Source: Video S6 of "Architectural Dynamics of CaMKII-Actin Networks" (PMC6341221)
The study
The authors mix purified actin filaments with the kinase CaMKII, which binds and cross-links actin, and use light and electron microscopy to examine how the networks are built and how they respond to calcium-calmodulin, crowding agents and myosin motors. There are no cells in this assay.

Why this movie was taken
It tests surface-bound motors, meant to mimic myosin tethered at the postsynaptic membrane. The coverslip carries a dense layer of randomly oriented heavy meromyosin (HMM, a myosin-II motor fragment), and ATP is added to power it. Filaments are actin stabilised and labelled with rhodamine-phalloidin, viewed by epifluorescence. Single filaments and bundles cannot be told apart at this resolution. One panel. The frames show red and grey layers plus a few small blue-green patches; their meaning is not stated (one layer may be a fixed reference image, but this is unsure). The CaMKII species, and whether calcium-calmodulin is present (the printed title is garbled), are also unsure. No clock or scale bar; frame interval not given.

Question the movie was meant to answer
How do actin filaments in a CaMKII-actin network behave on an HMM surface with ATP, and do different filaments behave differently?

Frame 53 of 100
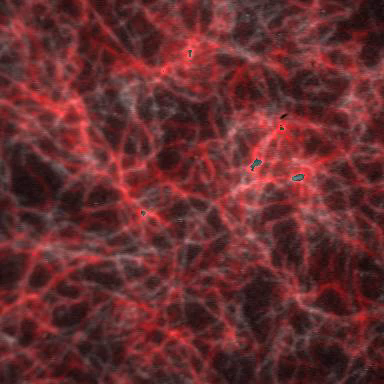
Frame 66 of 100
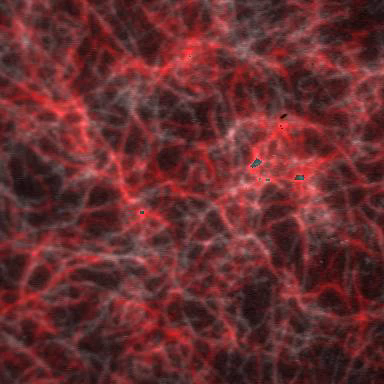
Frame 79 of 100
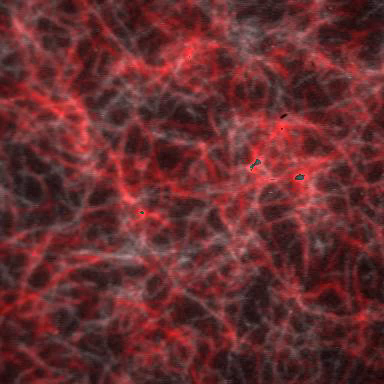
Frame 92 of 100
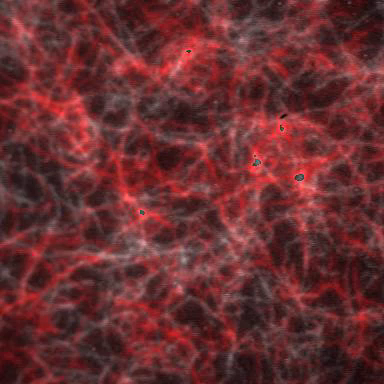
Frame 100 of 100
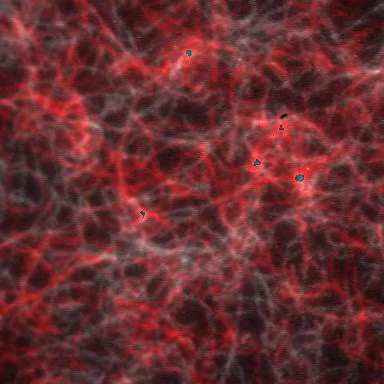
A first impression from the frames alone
The densest actin relocates into a new belt while the original nodes drain. Seen: live actin accumulates below the trunk's foot and joins into a belt, while the upper node and later the right-hand node's lower-left edge thin. Inference: density maxima are dynamic catchment zones, not permanent cross-linked anchors. The background does not predict where actin should gather. Convergent polarity, local CaMKII enrichment or a patch of weak or inactive HMM that traps arriving filaments are all possible.

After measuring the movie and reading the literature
A dense actin belt forms as nodes fade
In one movie of an actin mesh on a carpet of myosin motors, one new dense belt builds up while four older dense patches dim modestly, and the apparently fixed red network proves to be a frozen average of the movie's own first frames.

The claim that fails should come first. Nothing shows the belt drawing material in, or node actin travelling to it. Tile tracking that recovers an imposed convergence finds almost none here, and gathering the belt would need about 13 px of edge motion where the field's median is 1.9 px. The nodes' losses are also no larger than random redistribution gives (largest loss cluster p = 0.92).

What holds is narrower. In one field, one belt gains 68% in live intensity (41.5 to 69.9) while the whole field gains 4%. All 4 of 4 early nodes measured end dimmer, by 8 to 19%, but two of these changes are ordinary for the field. The timing needs correcting: the belt's left end grows by frames 14-40, its middle fills after frame 66, and the upper node had dimmed before frame 66 and then partly recovered. The belt's extent is unusual against spectrum-matched maps (p = 0.0175), its peak is not (p = 0.24), and it was chosen after the fact.

The red layer is not a second measurement. It equals the mean of live frames 1-21 (r = 0.975), frozen under every frame, so nodes look permanent in the composite whatever the filaments do. In the live layer about 20% of the early pattern remains at frame 100: 4% at the upper node, 19% at the left, about 26% at the right and at the trunk. Synthetic mixtures confirm the scale. Defocus and codec leakage were not separated, and 1.7% of pixels stay bright in over 80% of frames, so a minor fixed structure may exist.

Thus the part of the inference saying density maxima are not permanent anchors is supported for most of the signal in this field. The part calling them catchment zones is not supported. Local replacement of filaments is the best account, but single filaments were not followed. The belt's rising floor and falling relative contrast leave landing from above or thickening open, and neither CaMKII nor HMM is labelled.

The paper says cross-linked filaments stay immobilised and shows red as the immobile set. It does not mention a belt or relocation in what I read. The movie cannot prove immobility, because red is frozen by construction; it does not prove that CaMKII cross-links yield either, since these may be unheld filaments.

Dense zones that recruit and lose gliding filaments are known without cross-linkers, and remodelling of fascin-linked actin by myosin filaments is known. This is a new case of a known kind, with the frozen reference layer as its most useful point.

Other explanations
1. Chance redistribution plus picking the brightest late region, as the sole cause of the belt: about 45%; compatible with the main reading. For: the brightest early 5% falls 72 to 60, and the brightest late 5% had risen from 49; the belt's peak is not unusual (p = 0.24) and other patches gain as much contrast, e.g. 30.8 to 66.7 at x228-280, y7-60. Against: cluster size p = 0.0175.
2. Trapping by weak or dead HMM, or a CaMKII-rich patch: about 25%. For: steady local gain without convergence. No direct evidence; neither protein is labelled.
3. Actin transferred from the named nodes as the main source: about 12%. For: four named nodes lose about 117,000 units against the belt's gain of 182,000, and the right lower-left edge falls while the belt's right part rises. Against: losses and gains occur all over the field; the upper node is about 200 px away and a patch beside it gains; no path seen.
4. Landing from above, thickening, focus or illumination: about 15%. For: belt floor rises 75%, relative contrast falls, total intensity rises 4%. Against: absolute fine contrast rises and other regions dim at the same time.
5. Collective inflow: about 7%; tile tracking is against it.
6. Display or codec artefact for the belt: about 3%; keyframe jumps every 13 frames do not follow its smooth rise. The frozen red layer does cause the apparent persistence of the nodes.
These overlap and do not sum to one.

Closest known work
Nearest: PMC5489493 (opened by passages; Suzuki and Bausch 2017). Same: phalloidin actin on HMM with ATP, dense zones arising from disorder with filaments recruited and lost. Differs: no cross-linker, moving polar clusters, two-phase coarsening; here one stationary belt, no rise in contrast.
PMC3162599 (opened by passages; 2011): actin/fascin with myosin-II filaments, rearranging cross-linked structures in a dynamic steady state, material moving into clusters. Differs: fascin, free myosin filaments, coordinated pulses.
PMC7749307 (opened by passages; 2020): theory of interconverting nematic bands and polar waves; no cross-linker.
PMC3388086 (listing only; not opened): contraction in cross-linked active gels.
Left as new: only the instance, a CaMKII-actin mesh on tethered HMM whose live pattern is mostly replaced in one movie, and the finding that its red layer is a frozen average. Leads not read: Hussain, Molloy and Khan 2013 (cited in a check, not found) and Butt 2010 (a check tried a guessed id and failed).

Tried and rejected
TV-L1 optical flow and flux balance: predicted against observed change correlates 0.03-0.09; no positive control, so not used as evidence. Replaced by tile correlation with a control.
Belt kymograph: edges seem to draw inward, which points against my reading; tile tracking finds too little motion to explain it, so it stays a visual impression.
Whole-R intensity: rejected, as R contains the frozen reference.
Not done: single-filament tracking, a measured estimate of reference leakage into G by the codec, a null for long-lived bright pixels, and a test of defocus as a contributor to pattern loss. Leakage would make the true static share smaller; defocus would make it larger.
First script failed on an import. No speeds are given, as the frame interval is unknown; about 0.08 um per pixel is an estimate from the Fig. S4 bar.

